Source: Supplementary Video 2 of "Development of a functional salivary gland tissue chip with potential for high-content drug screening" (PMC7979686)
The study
The authors partially dissociate adult mouse submandibular glands (female C57BL/6J) or human parotid tissue into small cell clusters, and culture them in enzyme-degradable PEG hydrogel inside arrays of spherical silicone microbubbles. The resulting tissues are called salivary gland mimetics (SGm). They test the tissues' properties and their use for drug and radiation studies.

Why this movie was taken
It is part of the tests of calcium signalling. One mouse SGm, at day 7 of culture, was removed from its microbubble, loaded with the calcium dye Fura-2 AM and perfused with buffer, then with the muscarinic agonist carbachol (CCh, 100 nM). The text also cites this movie for ATP (100 µM); whether ATP is included is unclear. Pseudocolour shows the 340/380 nm ratio, which rises with intracellular calcium; no colour bar is visible in the two frames seen, but warmer colours presumably mean a higher ratio. Single panel, ×40 objective. The method states one image per second; no clock, scale bar or mark of agonist addition is visible in those frames.

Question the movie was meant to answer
Does intracellular calcium in the SGm change when agonist is perfused, and if so, where and when?

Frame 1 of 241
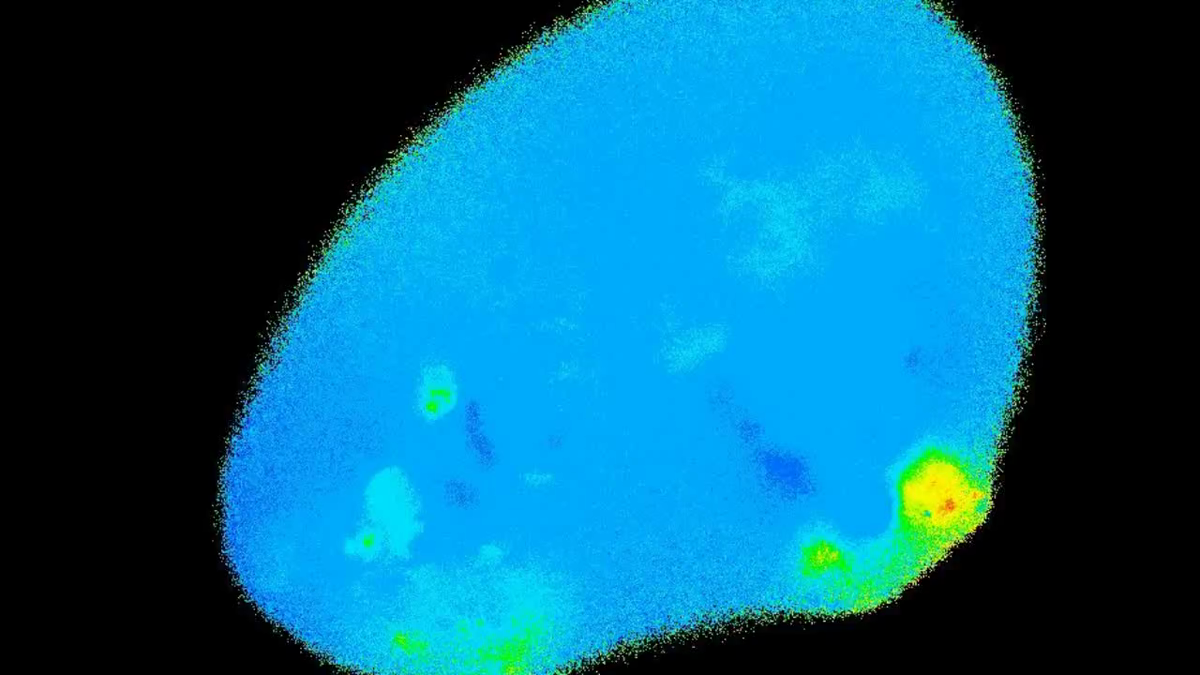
This salivary mimetic is a living cluster regrown from submandibular gland fragments, in which secretory acinar cells and duct cells would be expected, although the Fura-2 ratio cannot tell them apart. In native acinar cells, carbachol acts on muscarinic receptors, mainly M3 with some M1. Through Gq and phospholipase C these generate IP3, which releases calcium from the endoplasmic reticulum; store-operated entry then sustains the rise. Calcium opens apical TMEM16A chloride channels and basolateral potassium channels, driving fluid secretion. ATP, if included, would instead act through P2X and P2Y receptors. The experiment asks whether the cultured cells have kept this receptor-to-calcium pathway.

The tissue now appears to be at rest, presumably in buffer: most of it holds a nearly uniform, low ratio, as expected if pumps are keeping cytosolic calcium low. A few cells or small groups differ, most strongly a rounded focus at one margin with a smaller neighbour, and weaker patches elsewhere. These could be spontaneously active cells, or damaged cells that no longer exclude calcium; a single frame cannot decide. The speckled rim probably reflects weak dye signal, which makes the ratio noisy, rather than a layer of active cells.

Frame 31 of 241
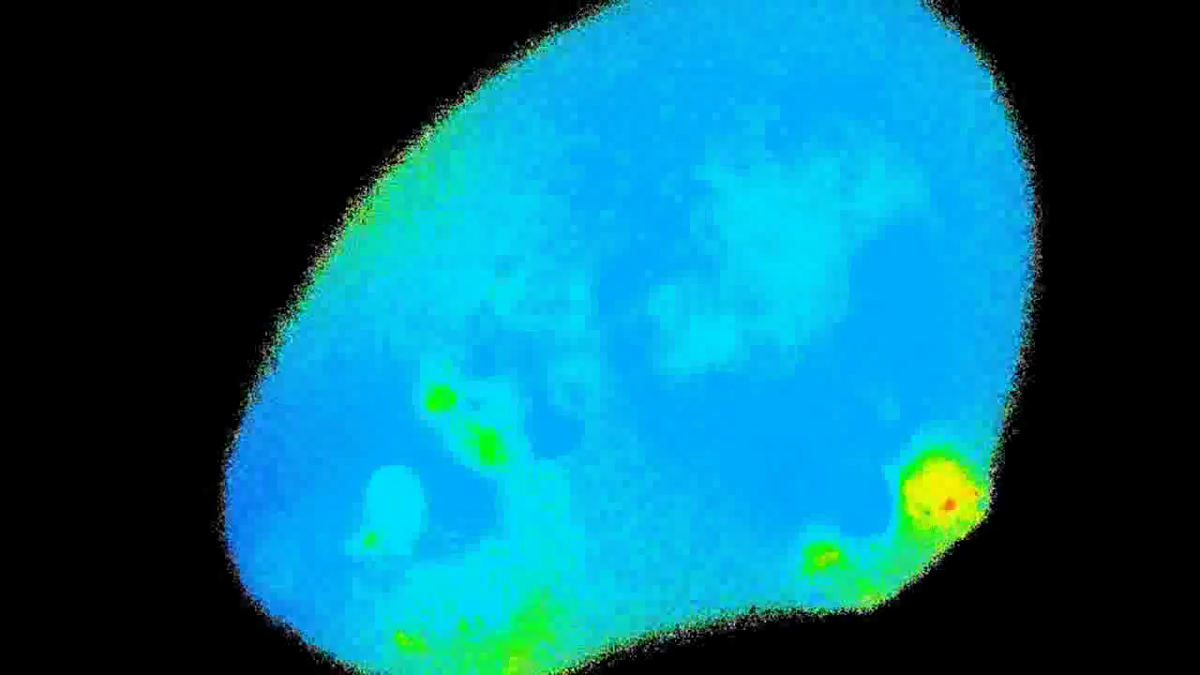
Separate cell groups within the mimetic begin raising their calcium, which suggests that agonist has reached the tissue. After a quiet start, an inner patch brightens by about frame 11. Other groups join from about frame 21, and by frame 26 a streak of cells that began below the resting ratio is among the higher ones. The order is patchy, with no single front sweeping in from the edge, and large areas remain near baseline. Uneven carbachol access, differing receptor sensitivity or local coupling through gap junctions could each explain this. In native acinar cells, low carbachol concentrations often give delayed, oscillating responses.

The lower-margin group peaks near frame 26 and has partly fallen by frame 31, as the opposite flank rises. Pumps are therefore probably already clearing calcium there. The strongest original focus barely changes, which favours damaged or calcium-loaded cells over spontaneous spiking. Because agonist addition is unmarked, spontaneous activity remains possible.

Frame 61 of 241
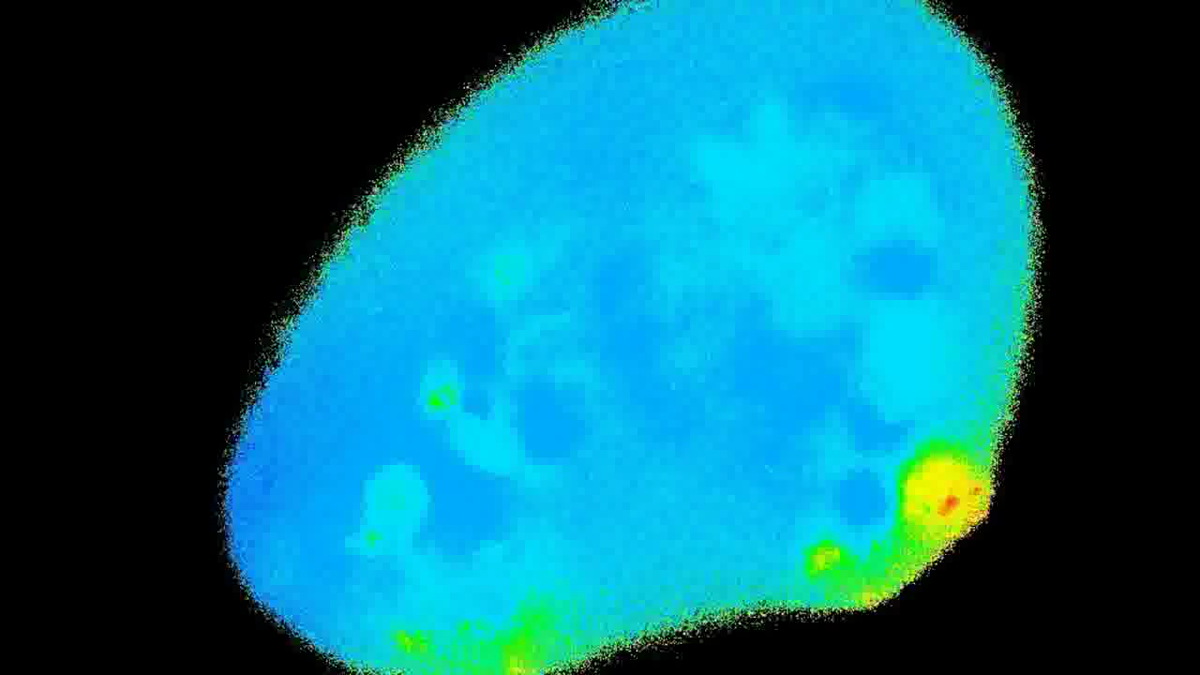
Calcium is now raised across much of the mimetic at once, with faster spikes riding on this broad rise in some cells. The raised share of the interior climbs from about a quarter at frame 31 to nearly half around frames 39-41, then falls to a quarter by about 55-60, still well above the roughly 5% at the start. A rise this broad fits carbachol reaching muscarinic receptors through the tissue better than isolated spontaneous firing, although no agonist mark confirms it. Its persistence suggests continued IP3 production, probably helped by calcium entry, which the movie cannot test.

The streak of cells that began below its surroundings peaks near frames 35, 41 and 47, dipping between. The compact interior group beside it peaks around 34-37 and again near 45, and is back at baseline by 51. This looks like repeated IP3-driven release from the endoplasmic reticulum with pumping between pulses. Isolated salivary acinar cells at low agonist oscillate about 5-8 times a minute [PMC8352588]; if frames are one second apart, the 6-frame intervals here are slightly faster.

Elsewhere, the far-interior patch expands until about frame 41 and then shrinks, the flank that was rising at frame 31 declines, and cells near the opposite edge rise later. Several rounded groups stay near baseline inside the raised tissue, so sensitivity or access differs between groups. The strongest marginal focus remains high throughout, further favouring damaged or calcium-loaded cells.

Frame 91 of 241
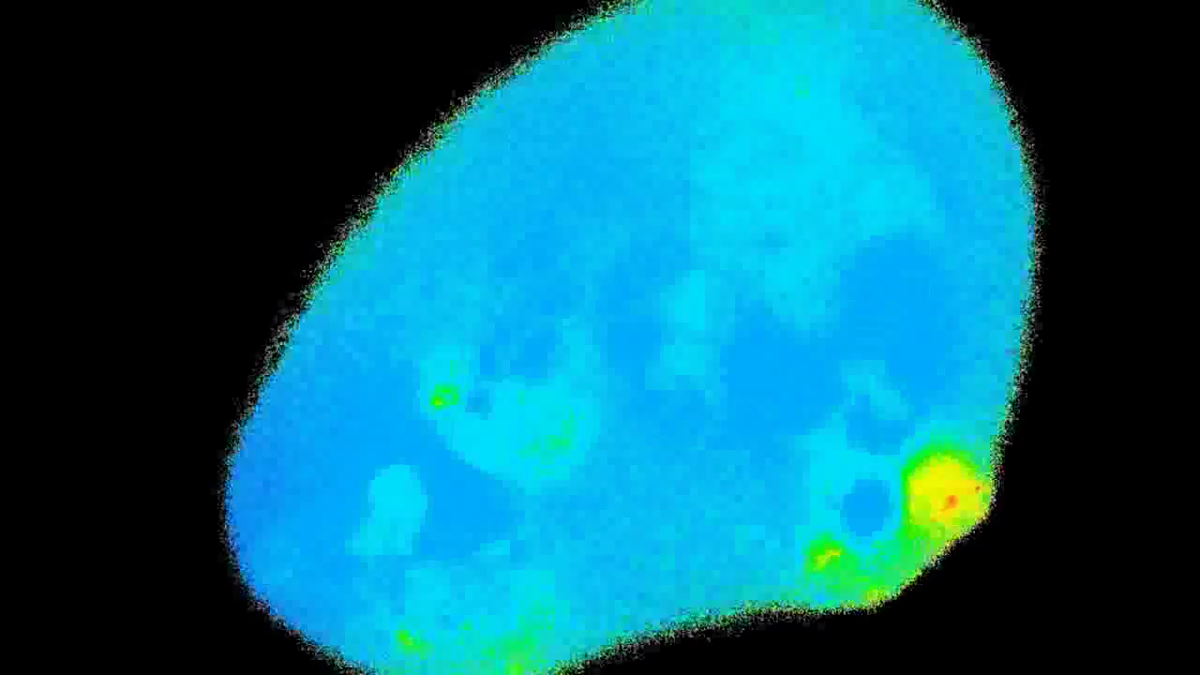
The broad calcium rise is renewed instead of clearing: the raised share of the interior climbs again to nearly 40% around frames 68-71 and is still about a quarter at 91. Continued receptor drive, with calcium entry refilling stores, would explain a response that persists this long while its individual groups rise and fall.

Against this background, the compact interior group that collapsed by frame 51 fires again. It is still low at frame 81, jumps at 83 within a frame or two, and has lost most of its peak by 88. By 91 a wider area around it has risen. Refilled stores are probably discharging again through IP3 receptors, whose activation by calcium would explain the abrupt rise. The widening suggests IP3 or calcium passing through gap junctions, or paracrine ATP, although neighbours firing independently would look similar.

Elsewhere, shallower rises come and go. The flank patch near the strongest marginal focus returns to a low ratio by about frame 71, a band along the opposite flank rises around frames 66-76 and then fades, and a broad far-interior area rises again by frame 91. Timing therefore differs between groups even while the tissue as a whole stays raised. The marginal focus stays high without pulsing.

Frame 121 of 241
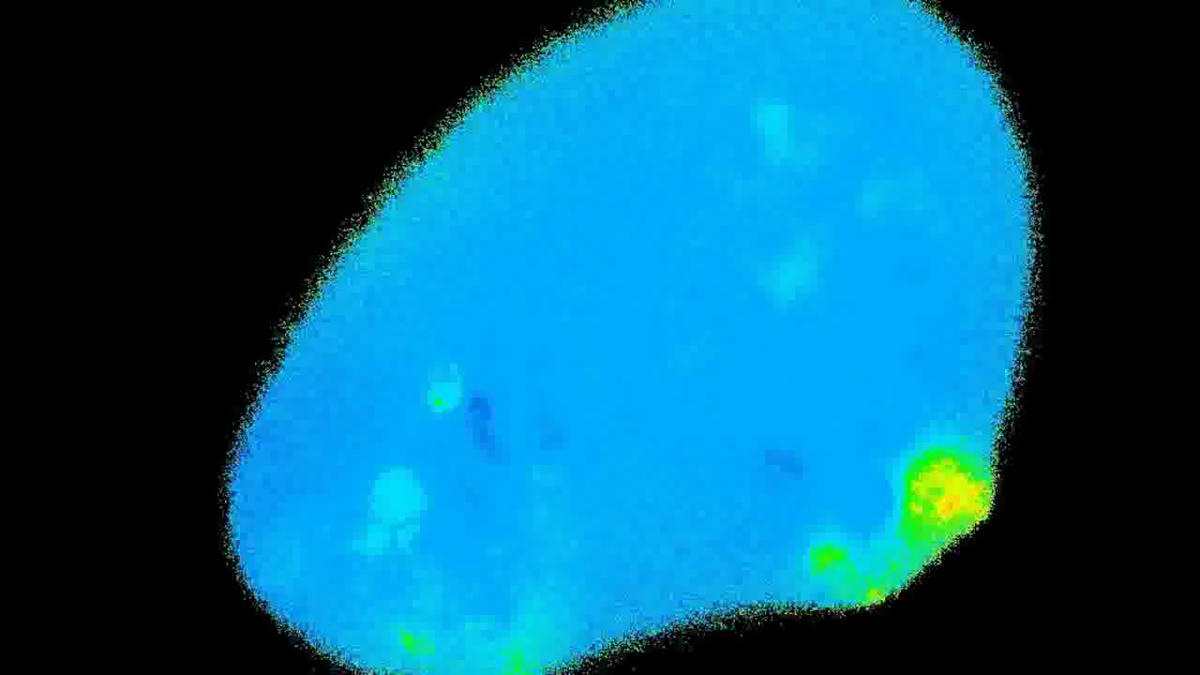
The broad calcium response now ends. The raised share of the interior falls from about a quarter at frame 91 to about 4% by 111 and 3% by 121, leaving a mostly low, uniform ratio with a few small groups still signalling. Carbachol washing out, receptor desensitisation or partial store depletion could each end it, as pumps return calcium to stores or expel it; the movie cannot choose between them.

Before it fades, the raised zone in the interior moves outward. It widens until about frame 94, then its centre drops to baseline by 98 while a rim of cells on the flank side stays raised until about 104. Only a faint patch nearer the flank remains at 106-111. A raised rim outlasting its centre favours spread from neighbour to neighbour over independent firing, although it does not identify the messenger. Cells beside the streak end below their surroundings, as they began.

The broad far-interior rise breaks into smaller patches, and compact groups there brighten at frame 116 and partly fade by 121. The marginal focus and its smaller neighbour dim in step with the tissue, so part of their signal probably belonged to the response. The ovoid group near the opposite end stays raised without clear pulsing.

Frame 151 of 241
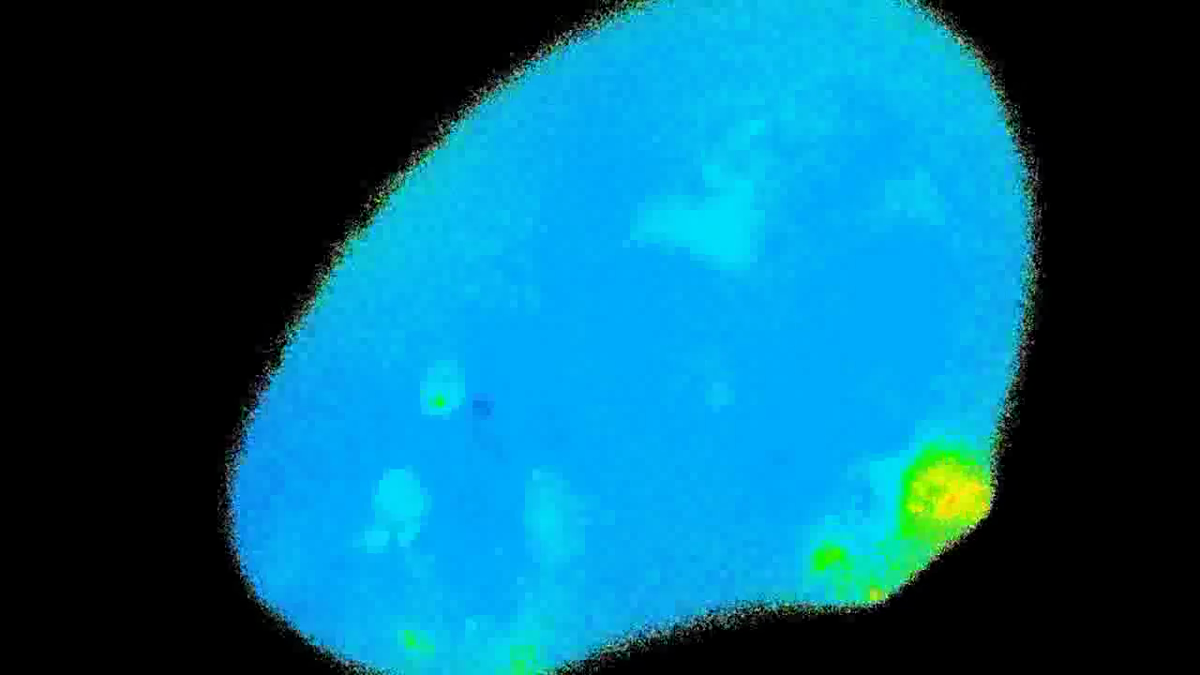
Local calcium signalling revives, but the broad response does not return: at most about 8% of the interior is raised, against nearly half around frame 40. Some cells therefore still have stores and receptors able to release calcium, while agonist loss or partial desensitisation across the rest remains possible. Residual carbachol or spontaneous activity could each drive these smaller pulses.

Two compact far-interior groups brighten by frames 130-132 and fade by 136, then a broad neighbouring territory builds between 138 and 141. Its highest ratio shifts toward the far end at 143-146, then back inward by 148-151 as the first cells decline. The reversing direction fits local recruitment through gap junctions or paracrine signals, or staggered independent firing, better than one travelling wave.

The ovoid group near the opposite end falls by 131-136, stays low and recovers by 148-151, probably because its cells can release calcium again. A small flank group comes and goes around 136-141. Cells beside the marginal focus also rise from about frame 134, closing in on a low rounded core that narrows to a small spot by 142-148. The marginal focus itself stays high.

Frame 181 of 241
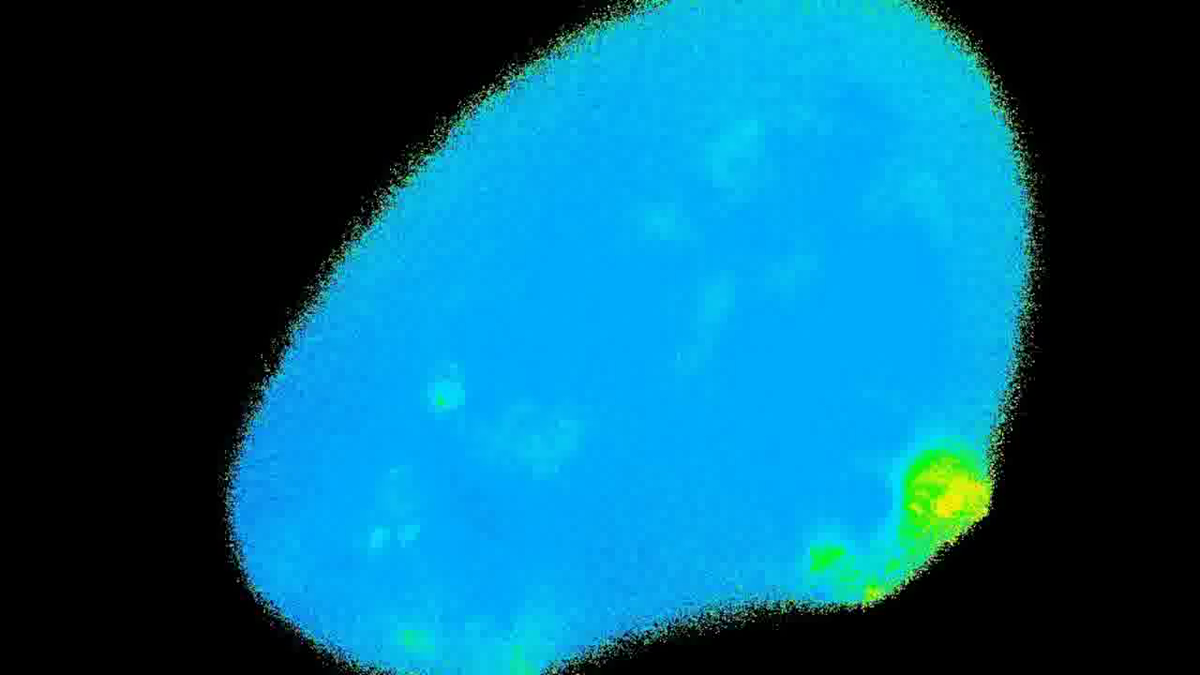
Calcium release keeps moving between cell groups: as one territory clears its calcium, another fires, and no tissue-wide rise returns in this interval. The broad far-interior rise has mostly gone by frame 156, just as a compact group near the far flank peaks; that group stays high at 161 and fades by 166. A neighbouring far-end territory then rises at 166 and broadens across several patches by 176, but falls nearly to baseline by 181. Gradual broadening followed by rapid decline suggests local recruitment and then efficient pumping, without much sustained calcium entry. If frames are one second apart, these pulses last roughly 5-15 seconds.

Beside the small persistent focus, an inner group shows recruitment more directly. A speck at frame 174 fills the group by 175-176, and at 177 the raised area reaches across the adjoining streak almost to the persistent focus. It holds there to 179 and has collapsed by 182, with the first and last cells clearing together. This is the group that fired near frames 36 and 83, supporting store refilling and renewed release, and its spread fits coupling between neighbours through gap junctions or a paracrine signal. Its ratio now rises much less than before, so release is probably weaker. The ovoid group fades again, and the marginal focus dims slightly.

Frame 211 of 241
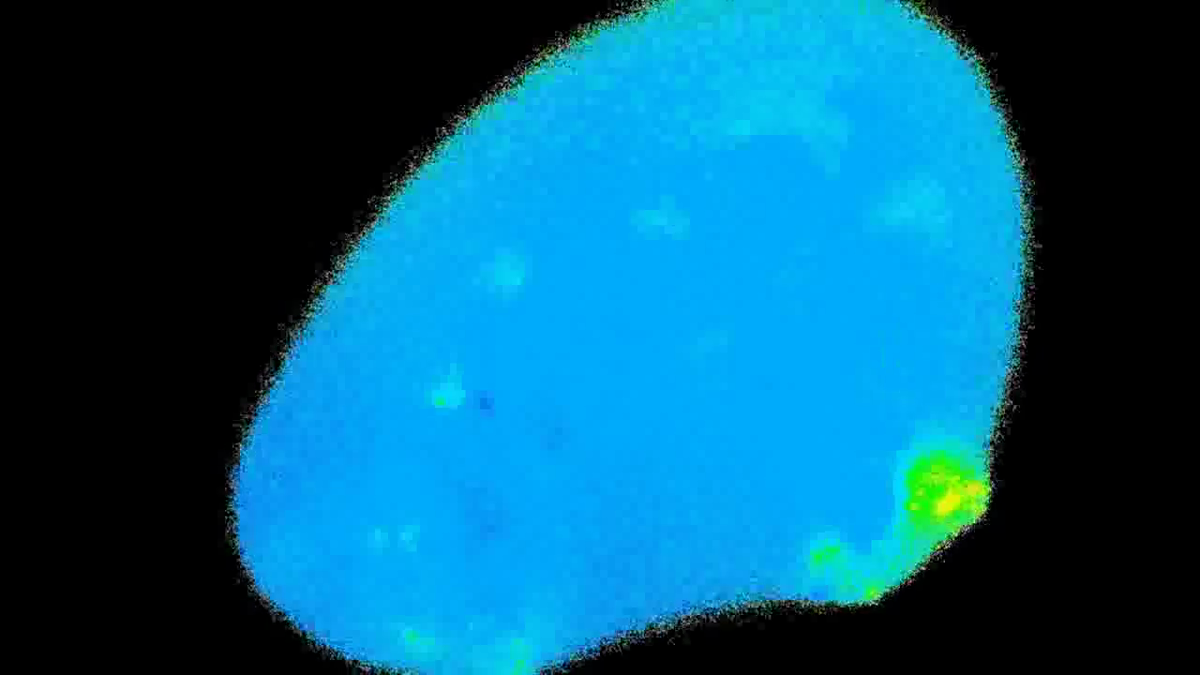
A compact group near the flank, just beyond the marginal focus, now gives the strongest calcium pulse of this interval. It is at baseline at frame 191 and raised by 193-194. Its core climbs to a peak around 198-200, while the surround widens little, then it fades by 206 and is gone by 208-211. The same site was raised during the broad early response, around frames 38-66, so these cells responded then and can release again. The pulse probably reflects regenerative IP3-receptor release, ended by pumping without a sustained entry phase. The graded surround may be weaker calcium in neighbours, but out-of-focus light could produce it too. The marginal focus shows no matching rise beside it, only a slow dimming, so the pulse does not visibly recruit those cells.

In the far interior, patches hand activity on through frames 186-201, nearly vanish at 206, then a shallow, broader rise returns by 211. The inner group that fired at 174-180 is back at baseline by 183, and spots beside the small persistent focus drop below their surroundings, recovering partly by 206-211, probably through vigorous calcium clearance. A small group reappears at 206 where one came and went around 136-141. Firing remains local and small in extent, so residual carbachol and spontaneous activity cannot be separated for these late pulses.

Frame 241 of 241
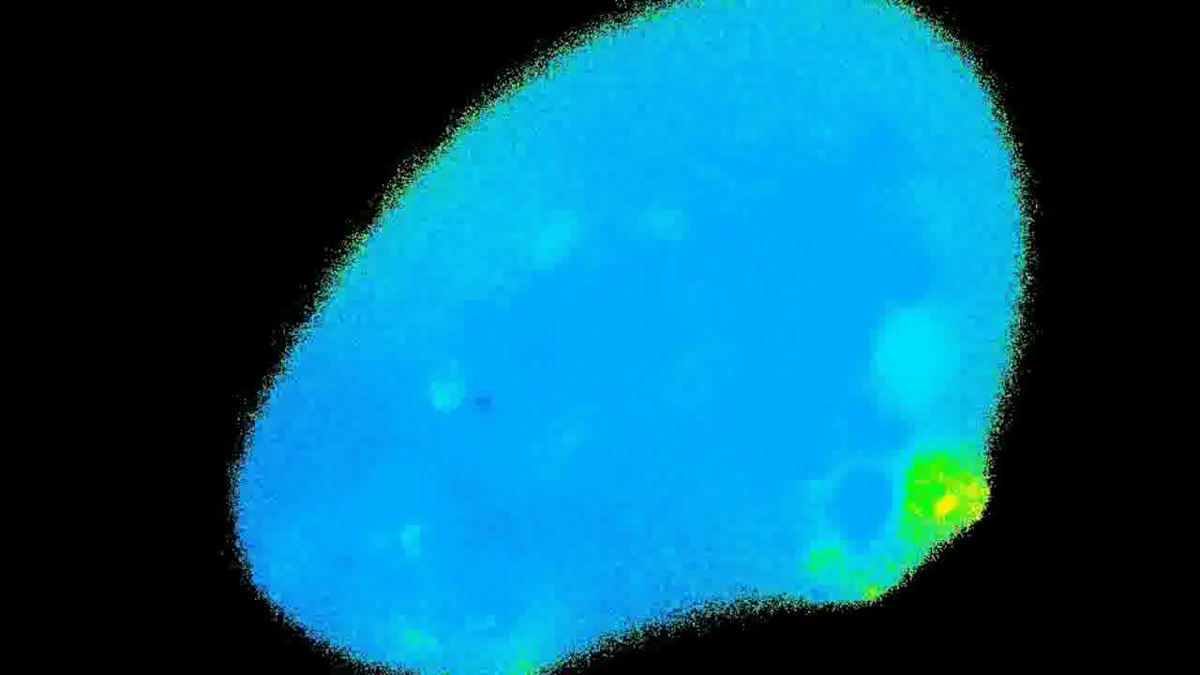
Cell groups keep releasing and clearing calcium until the recording ends, so the late activity stays local. A far-end patch is strongest around frames 213-216 and fades by about 221-226, while an interior group and another toward the flank climb through 221-226 and weaken by 231. Just then the compact flank group beyond the marginal focus, which pulsed around 194-206, rises again from baseline and is still high at 241. This pulse lasts at least as long but is much weaker, which fits renewed IP3-driven release from incompletely refilled stores or with less receptor drive. The opposite flank also begins a shallow, wider rise by 239-241.

From about frame 238, cells beside the marginal focus again form a faintly raised ring around a baseline core, as they did during the broad early rise. The core narrowed when cells there rose around 142-148, so it is more likely a less responsive cell group than a fixed lumen. The focus stays the highest point but has dimmed well below its starting ratio, so it is not simply constant.

Overall, the cells show one broad, lasting calcium rise early on, then repeated, local, reversible pulses. The early rise is probably the carbachol response; without an agonist mark, the late pulses could be residual or spontaneous.

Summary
In native salivary acinar cells, muscarinic receptors act through IP3 to release calcium from the endoplasmic reticulum, store-operated entry refills it, and pumps clear the cytosol. Calcium-activated chloride and potassium channels turn each rise into fluid secretion [PMC8352588]. This mimetic shows the rise-and-clearance part, although Fura-2 cannot show the source of the calcium or the cell type.

The tissue gives one broad, lasting rise followed by small local pulses. About 5% of the interior is raised at the start. Groups begin rising around frames 11-22, nearly half the interior is raised around frame 40, and a quarter or more stays raised until about 95, before returning near the starting ratio by 110-125. Some groups spike repeatedly on top of this rise. From about 131 to 241, local pulses continue, with at most about 8% raised at once. At the stated one image per second, the broad rise lasts over a minute and most pulses roughly 2-15 seconds. Groups recruit or follow their neighbours, but no single wave crosses the tissue.

The marginal focus stays highest without clear pulsing, but is not constant: it dims as the broad response ends and again slowly to 241. Its weaker neighbour and the foci along that edge rise modestly with the response and then fall.

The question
Probably yes. Calcium rises broadly from about frame 22, peaks near 40 and is back near its starting ratio by about 110-125. It appears first in separate interior, far-end, lower-margin and flank groups, not as a front from the edge, and rounded groups stay low within it.

The video's caption names carbachol alone, and the rise fits a low dose of it. In the companion whole-chip movie, nearly all of about 35 mouse mimetics brighten together within some 12 frames after a flat start, then decay, as a shared agonist would make them do. A human companion is slower and patchier. However, this movie marks no addition and its flat start is about 11 frames, so the cause is inferred; the late local pulses could be residual agonist action or spontaneous. Proof would need a marked addition, a longer buffer baseline, atropine, a vehicle-only run and repeat mimetics.

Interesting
First, a streak of cells below the surrounding ratio at frame 1 becomes a strong responder. It peaks near frames 25, 35, 41 and 47, and is low again by 121. If frames are one second apart, the 6-10 second intervals are close to the 5-8 oscillations a minute of isolated acinar cells at low agonist [PMC8352588], which makes acinar-like signalling plausible. Calibrate the ratio, inhibit SERCA or PMCA, then stain the same cells for aquaporin-5 and keratins.

Second, signals spread out from one interior group. After it fires at frame 83, the raised area widens until 94, then leaves a rim on the flank side as its centre clears. At 174-177 a smaller event grows from a speck across the adjoining streak. Gap junctions or paracrine ATP could carry it; carbenoxolone and apyrase would separate them. Confidence in the spread is moderate, in its cause low.

Third, a rounded core beside the marginal focus stays low inside a raised ring during the broad rise and again at 238-241. It narrows when cells there rise around 142-148, which weakens the idea of a fixed lumen and favours a less responsive cell group. Confocal calcium imaging followed by ZO-1 staining would test it. The slight retreat of the tissue outline is probably not contraction: internal landmarks do not move closer together, so fading dye at the thin edge is the likelier cause.

